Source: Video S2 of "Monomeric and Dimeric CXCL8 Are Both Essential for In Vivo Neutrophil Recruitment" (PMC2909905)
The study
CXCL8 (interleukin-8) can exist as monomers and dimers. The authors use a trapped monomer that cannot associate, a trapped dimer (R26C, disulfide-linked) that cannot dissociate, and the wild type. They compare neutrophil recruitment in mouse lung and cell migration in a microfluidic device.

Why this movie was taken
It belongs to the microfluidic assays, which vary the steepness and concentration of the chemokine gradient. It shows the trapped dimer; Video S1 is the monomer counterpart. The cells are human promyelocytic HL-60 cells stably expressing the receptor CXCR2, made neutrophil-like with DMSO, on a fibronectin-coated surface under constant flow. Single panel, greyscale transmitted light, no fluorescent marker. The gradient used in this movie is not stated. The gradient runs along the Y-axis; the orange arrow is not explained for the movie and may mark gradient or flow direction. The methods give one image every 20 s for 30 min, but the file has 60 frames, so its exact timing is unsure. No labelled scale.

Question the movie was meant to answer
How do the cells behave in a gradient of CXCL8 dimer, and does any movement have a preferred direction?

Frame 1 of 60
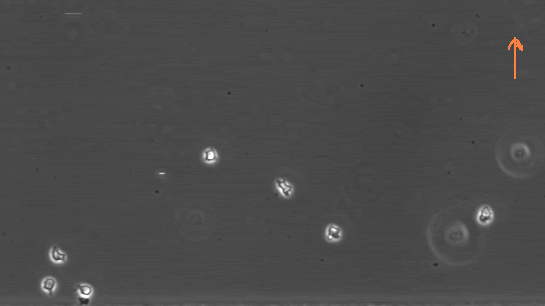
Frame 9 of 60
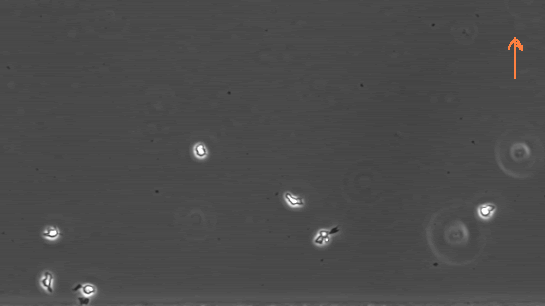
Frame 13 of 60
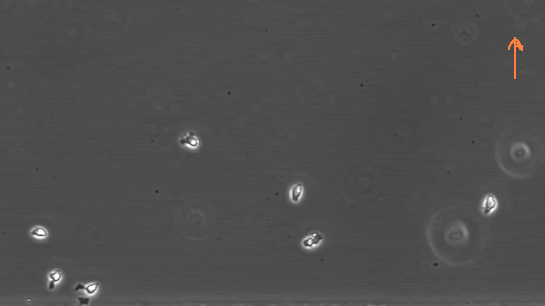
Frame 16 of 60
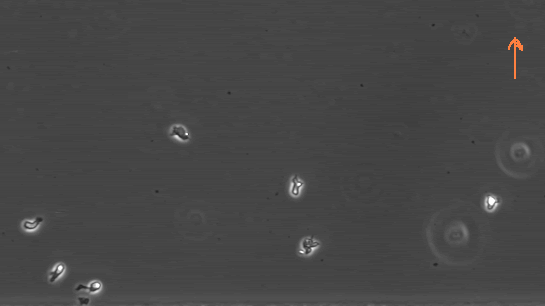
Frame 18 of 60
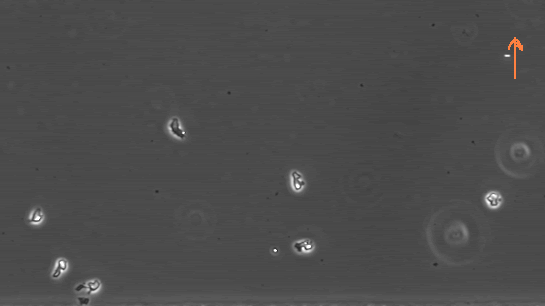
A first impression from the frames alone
Three cells follow staircase paths, alternating runs along the arrow with runs across it. Seen: the lower central cell goes mainly sideways (about frames 4-19), straight up the arrow (25-40), sideways (45-54), then up again. The upper central cell goes up (12-29), sideways (29-41), obliquely, sideways (49-56), then up. The departing cell goes up (1-6), sideways (6-14), up (14-21), sideways (21-26), and its probable halo then goes up. The cells may be switching between gradient-led runs and crosswise runs, rather than steering with uniform noise. Crosswise is also the axis along which particles streak, so the crosswise runs could follow flow or substrate texture. Alternation between polarity-driven and cue-driven steering is my inference.

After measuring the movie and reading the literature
Apparent staircase cell paths fit a biased wander
Only one of six moving cells makes a clean staircase of runs along and across the arrow; taken together the six paths look no more stepped than a simple persistent wander with an upward bias, although six cells are too few to rule out a stepping habit in a few of them.

What cannot be tested comes first: no movie stops the flow, rotates the gradient or omits the chemokine, and six moving cells are few.

These HL-60 cells head broadly up the arrow; all six moving cells end 45 to 113 px higher. The question is whether their detours form a staircase. One of six does so cleanly: the cell leaving on the left goes at 90, 175, 93 and 195 degrees. Two of six, the central cells, have some such legs joined by oblique ones at 133, 128 and 31 degrees. Three of six, omitted from the note, move mostly obliquely. Drift does not explain the paths.

The note set its own refutation: a one-peaked heading distribution, or a drifted walk that makes staircases just as clear. Pooled headings form one broad hump around the arrow. The along-or-across score is -0.01, against 0.02 +/- 0.12 for a persistent walk with upward drift; the best three cells give 0.22, as do the best three simulated cells. Crisp, long alternating runs in three of six cells would have been caught 95% of the time. Shorter or noisier runs, or a habit of only one or two cells, would often be missed. So the data exclude a strong staircase rule, not a weak or rare one.

Two measurements lean the other way. The departing cell's four legs occur in only 1-4% of simulated sets, though that statistic was chosen after seeing the track. Its last sideways leg is travelled compact and then round, in larger steps along the streak axis, so flow may have slid a loosely attached cell; without it, three legs are matched in 21% of sets. Right-angle turns are slightly common, 33% against 23% (P = 0.16). Flow in one direction cannot explain all crosswise runs, since one central cell goes 92 px right and another 86 px left.

Video S1, the monomer, shows one oblique peak and no staircase, but its short tracks are a weak comparison.

The paper reports a chemotactic index. Its Fig 7A plots tracks on flow and gradient axes, a few with square corners among many oblique ones, without comment in the passages read. The nearest work opened, PMC2729408, explains persistent runs and biased turns by pseudopod choice in Dictyostelium; HL-60 pseudopods increase at turns (PMC5614560). That lobes drive the turns here is inference.

For these six cells the corners are visible, but a staircase rule is not demonstrated; ordinary biased, persistent crawling suffices.

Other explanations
1. Flow-assisted sideways legs. For: particle streaks are horizontal in the supplied frames; Fig 7A marks flow as horizontal and many of its tracks lean to the flow side; the departing cell is compact and bright on its last sideways leg (round by frame 24), with steps up to 8 px while fully in view against 1-6 before. Against: the upper central cell travels 92 px right and the lower central 86 px left, so one flow direction cannot carry both; across and along speeds are alike. I did not establish flow direction. About 10% as a general cause; about 45% for that one leg.
2. True switching between polarity-led and gradient-led runs. For: the departing cell; corners in two others; low power against a minority or noisy habit. Against: pooled headings and nulls. About 7%.
3. Substrate texture or grooves along x. For: faint horizontal lines in the image. Against: they look like camera or coding texture, and three cells cross them obliquely. About 2%.
4. Stage drift or tracking artefact. Disfavoured by the background and fixed-particle measurements. Below 1%.
5. Pseudopod choice setting the turns. Cells often show two or three lobes near turns, by eye only. This is a possible mechanism for the favoured walk and predicts no fixed image axes.

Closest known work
Nearest opened: PMC2729408 (passages read), Dictyostelium in a cAMP gradient. Persistence comes from alternating left/right pseudopod splitting, each pseudopod is slightly biased, and off-track cells are corrected by hops and new pseudopods. Same: persistent runs and turns with a gentle bias. Differs: organism, small zigzag angles, no flow axis.
PMC2909905 (source, opened): same cells and device, Fig 7A tracks with corners, no analysis of runs.
PMC12088397 (opened at passages): model of pseudopod splitting in shallow gradients, noting neutrophils also use pseudopods. Differs: not HL-60 under flow.
PMC5614560 (opened at passages): HL-60 pseudopods grow in size and number when cells change direction. Same cell line; differs in collagen and no gradient steering.
PMC10651737 (not opened, listing only): leukocytes migrating upstream on ICAM-1.
No listing in my searches described alternation between gradient and flow axes. What is left as new: one cell with four right-angled legs, not enough for a finding.

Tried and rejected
- Heading histograms at four windows: no second peak.
- Velocity autocorrelation: sideways velocity seemed to have longer memory (0.43 against -0.04 at lag 3), but removing each cell's mean dropped it to 0.08.
- Segment fitting at three tolerances against three nulls: only the departing cell stands out.
- Speeds along and across, and rotated axes: nothing.
- Right-angle turns regardless of axis: 33% against 23%, P = 0.16.
- My first draft claimed that noisy staircases always scored above the data. True of the pooled score when all six cells do it, but the mixed-population test showed poor power for few or noisy staircase cells, so the claim is narrowed.
- A check is discarded: its null walk gave x and y the same noise. A check fixes this (x-y correlation 0.001).
- Null parameters come from the same six tracks, so simulations test shape, not the presence of bias.

